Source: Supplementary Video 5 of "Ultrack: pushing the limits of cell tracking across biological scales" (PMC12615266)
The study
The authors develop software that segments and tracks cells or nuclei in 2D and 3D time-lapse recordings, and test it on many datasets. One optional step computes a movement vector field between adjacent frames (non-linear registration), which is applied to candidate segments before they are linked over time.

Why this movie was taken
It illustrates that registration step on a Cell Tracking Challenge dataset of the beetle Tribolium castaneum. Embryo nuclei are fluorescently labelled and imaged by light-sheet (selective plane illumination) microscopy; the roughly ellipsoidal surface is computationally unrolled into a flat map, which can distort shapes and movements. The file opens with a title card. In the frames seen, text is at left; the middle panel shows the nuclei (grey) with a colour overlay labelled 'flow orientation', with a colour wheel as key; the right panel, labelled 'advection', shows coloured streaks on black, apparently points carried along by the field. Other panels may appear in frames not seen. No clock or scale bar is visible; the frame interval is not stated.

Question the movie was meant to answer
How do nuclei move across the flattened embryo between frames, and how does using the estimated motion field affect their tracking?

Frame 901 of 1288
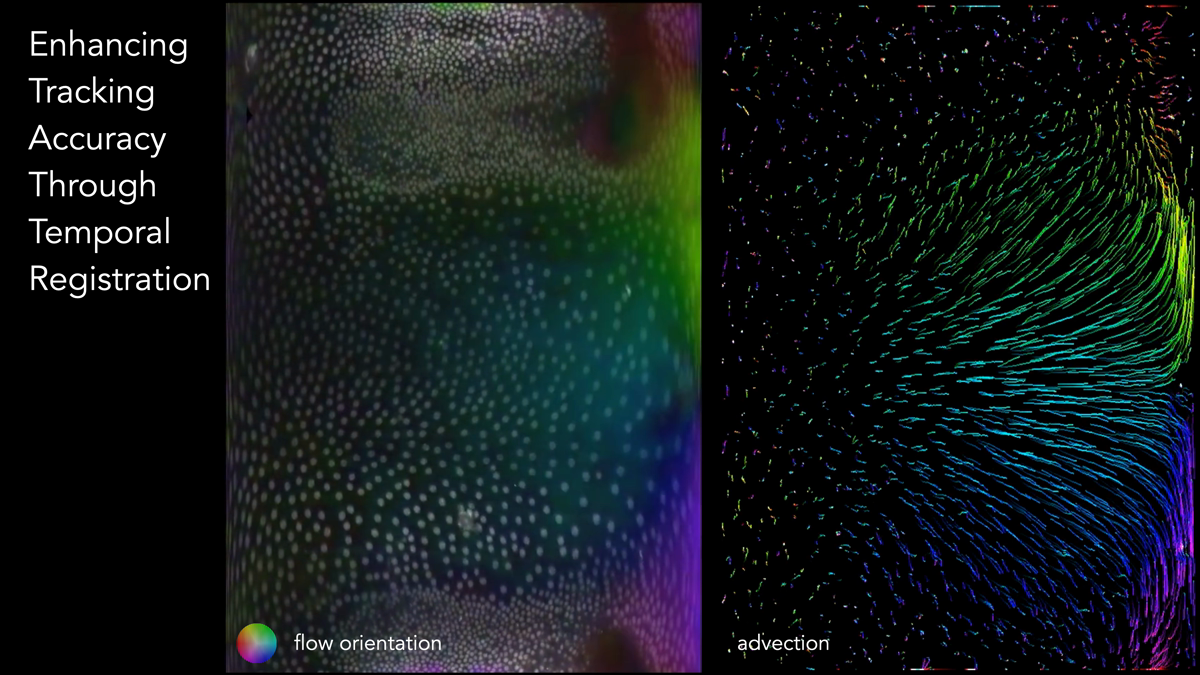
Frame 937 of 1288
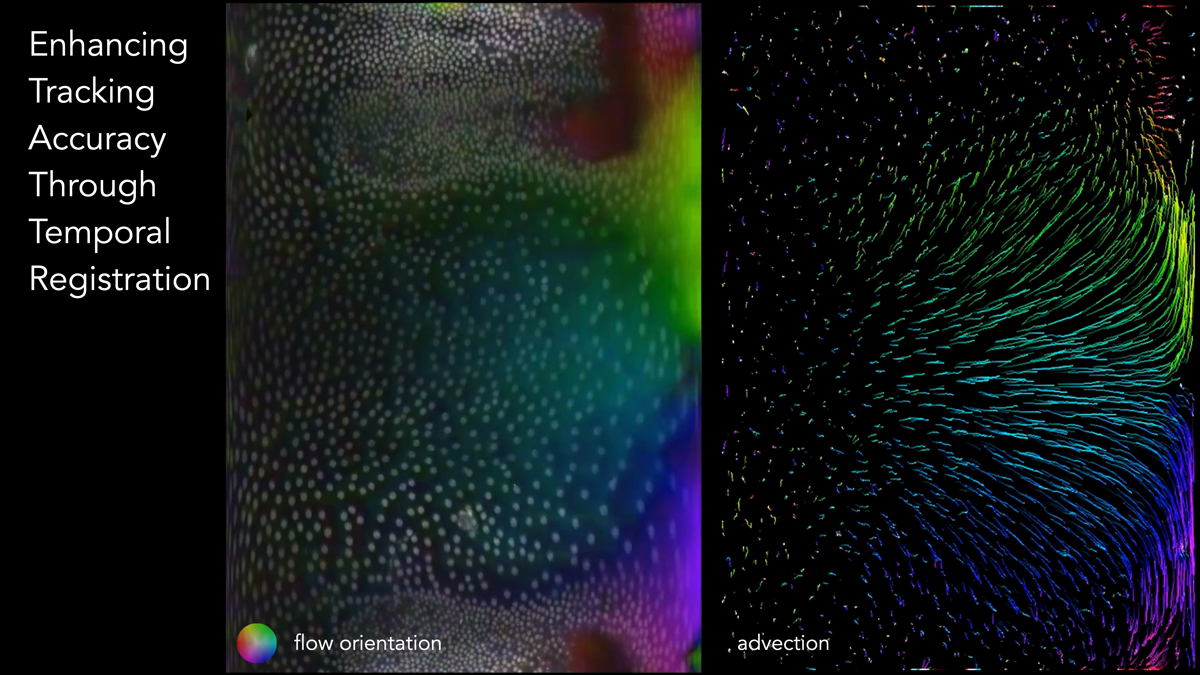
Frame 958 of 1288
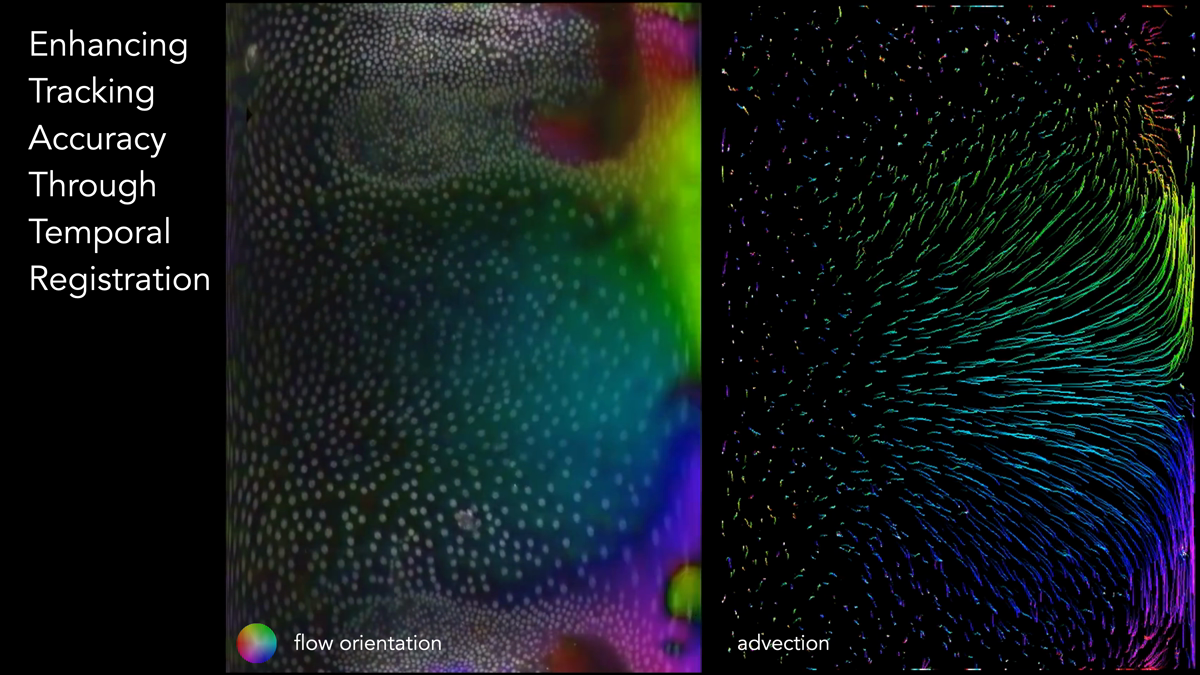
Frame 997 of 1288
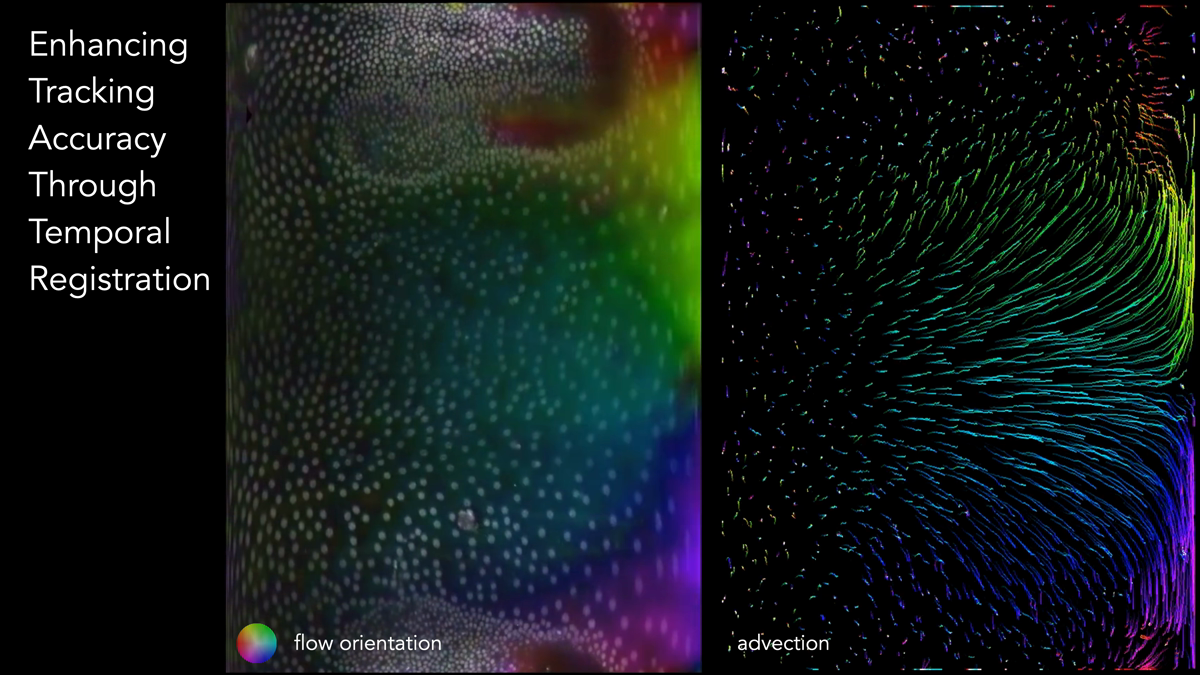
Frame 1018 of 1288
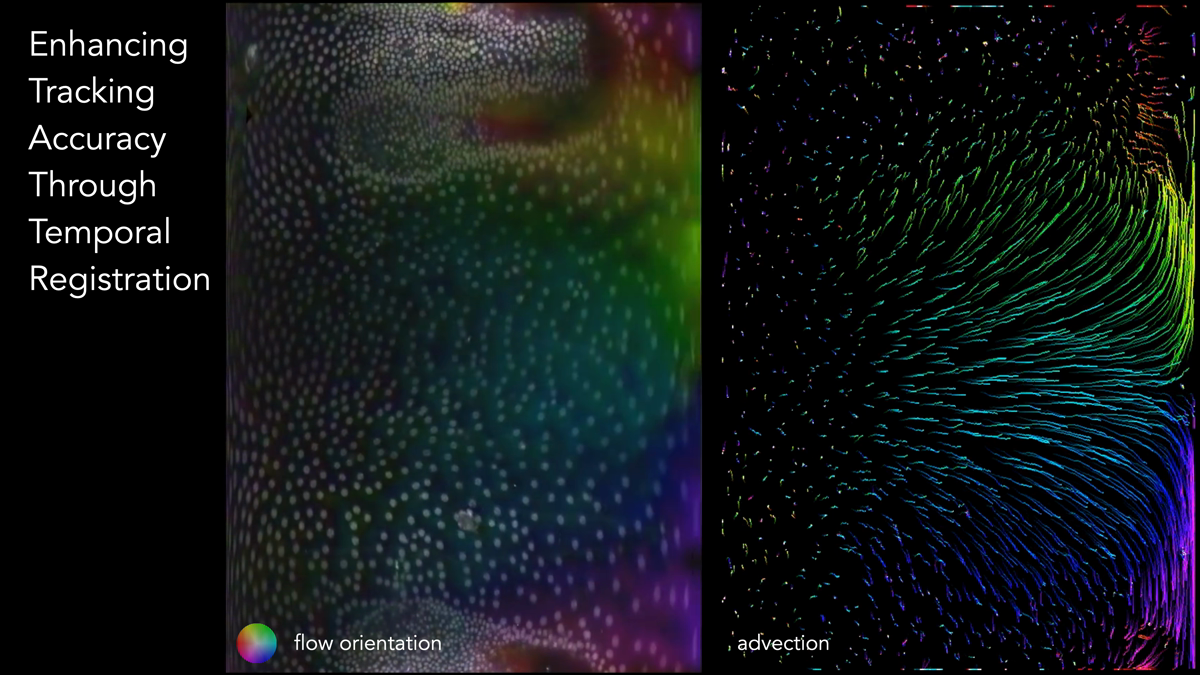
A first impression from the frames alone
A transient burst interrupts an otherwise steady poleward glide. Seen: axial nuclei go from about a fifth to about two-fifths of a spacing per time point, peak in the 960s, then slow. The motion code brightens and dims with them, while slow-pole tissue does not quicken, so a sampling change is unlikely. Inference: a threshold event, such as loss of resistance when the fold turns the pole, release of an attachment, or a rise in pull. The background predicts smooth flow, not a burst.

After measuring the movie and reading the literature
Beetle egg membrane surges around the rear pole
In the one beetle embryo filmed, the thin cell sheet spreading over the yolk roughly doubles its speed for some ten to twenty time points while crowded cells pass the rear end of the egg, and then nearly stops; the cause is untested.

First, the limits: this is one event in one embryo, on an unrolled map, with no acquisition clock. Speed on the curved surface, repeat embryos and forces could not be tested here.

The serosa is the thin outer membrane of the beetle egg. It spreads backwards over the yolk, round the posterior pole, and closes ventrally (PMC7645651; PMC13569860). The first reader saw the sheet suddenly quicken.

That is seen. Images advance once per five movie frames, none missed. Axial nuclei move 3.1 px per time point at frames 860-909, peak at 6.8 px at 967, and fall below 1 px by 1100; earlier scatter is 0.13 px. Matching individual nuclei gives the same curve. The late peak exceeds the earlier surge in 10 of 15 map columns listed, is a small bump in two, and is absent in the three farthest forward. 'Otherwise steady' is wrong: an earlier surge, a dip and a slow re-acceleration precede it.

A sampling change is unlikely. Upper-germband speed stays near 0.30 px per time point; the lower germband rises about 1.5-fold but late, and does not fall with the sheet. Peak times also run from frame 963 near the pole to 982 at mid-map. A fixed map distortion cannot make a peak in time; a changing posterior surface is not excluded.

What accompanies it? Crowded small nuclei clear the dorsal pole margin by about 875, gather at the ventral margin (peak count at 925), and drain by 1000. Mid-dorsal nuclei thin by about a third, but tissue on either side shows no extra thinning. Movement in the fold window rises later. Against a sudden trigger, the dorsal margin cleared about ten time points earlier, and ventral-posterior speed was already climbing by 860-910.

My inference is that pull or eased resistance begins posteriorly as the margin passes the pole and is transmitted forwards. Jain and colleagues found that the margin cable lengthens to the pole and then shortens, and that cable tension increases, which would make a speed-up unsurprising. Release of an attachment, stepped-up contractility and a true threshold are untested.

The source paper uses these data to test tracking and calls polar motion distortion. I found no speed curve in the papers opened; published flow fields used 20-30 minute sampling. Jain's supplementary movies, the likeliest place for it to be visible, were not seen. The other Tribolium clip cannot test it. What is left as new is a measured late surge in one embryo, needing 3D replication.

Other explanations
Longer acquisition gaps (about 3%): against. Upper germband speed is steady, about 0.30 px/tp before and 0.29-0.31 at 950-990 (from dx, dy), and peak times differ by place. Counter-measurements: its dx alone goes 0.09 -> 0.19, anterior-dorsal dx 0.11 -> 0.17, and the lower germband rises about 0.29 -> 0.43, but still high at 1010-1030 when the sheet has slowed; none doubles and falls with the sheet.
Drift or rotation (about 2%): against; far-anterior tissue 0.01-0.05 px/tp.
Fixed map distortion (about 1%): cannot create a peak in time at a fixed point.
Refitted or locally changing map surface (about 5%): not tested; static anterior and germband nuclei argue only against a global refit.
Matching error or overlay artefact (about 1%): against, though matching was poorest at the peak.
Faster fold advance pulling the sheet: the fixed fold window x520-600, y110-170 speeds up later (dy -0.5 at 950-970, -1.1 at 970-990; dx -1.04 at 990-1010), but the fold moves through that window, so a driver nearer the pole is not excluded.
Loss of attachment to the egg envelope (about 15%) and a step up in contractility (about 20%): untested.

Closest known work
Nearest: PMC7645651 (Jain 2020, opened, passages). Same tissue and kind of map: serosa 35% -> 100% of the surface; margin cable lengthens until the posterior pole, then shortens; dorsal recoil rises then plateaus. Left as new: the time course of sheet speed, with a late surge peaking first near the pole, in one embryo. Its supplementary figures and movies were not seen and may show it. PMC8642913 (QuickPIV, opened): serosa flow posteriorly then ventrally, at 20-30 min sampling and a few time points; no speed curve in the passages read. PMC13569860 (opened): stage sequence, anteroventral anchor; 30 min sampling, no speed found. PMC6794076, PMC6047830, PMC11274815, PMC9574626: keyword-read, no surge found. A 2019 study on blastoderm attachment to the egg envelope is known from memory only; search did not return it.

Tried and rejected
Template matching gave no output, apparently timed out, replaced by FFT correlation. Indexing bug in two kymograph runs, fixed in a check. Tested and found unlikely: dropped time points in the file, common clock change, drift, mismatched nuclei, overlay-only effect. Correction to my first version: the anteriorward delay was given as 4-5 tp over 330 px; it is 5.3 tp if the weak columns x335-365 are included, and about 4 tp over 270 px without them. The 1.5 min interval remembered for this benchmark dataset was not verified, so durations are in time points. Speeds at x>640 are foreshortened and noisier (correlation 0.75-0.84 in ventral and lower-lateral pole windows); the main speed claim does not use them, but the ventral statements do.

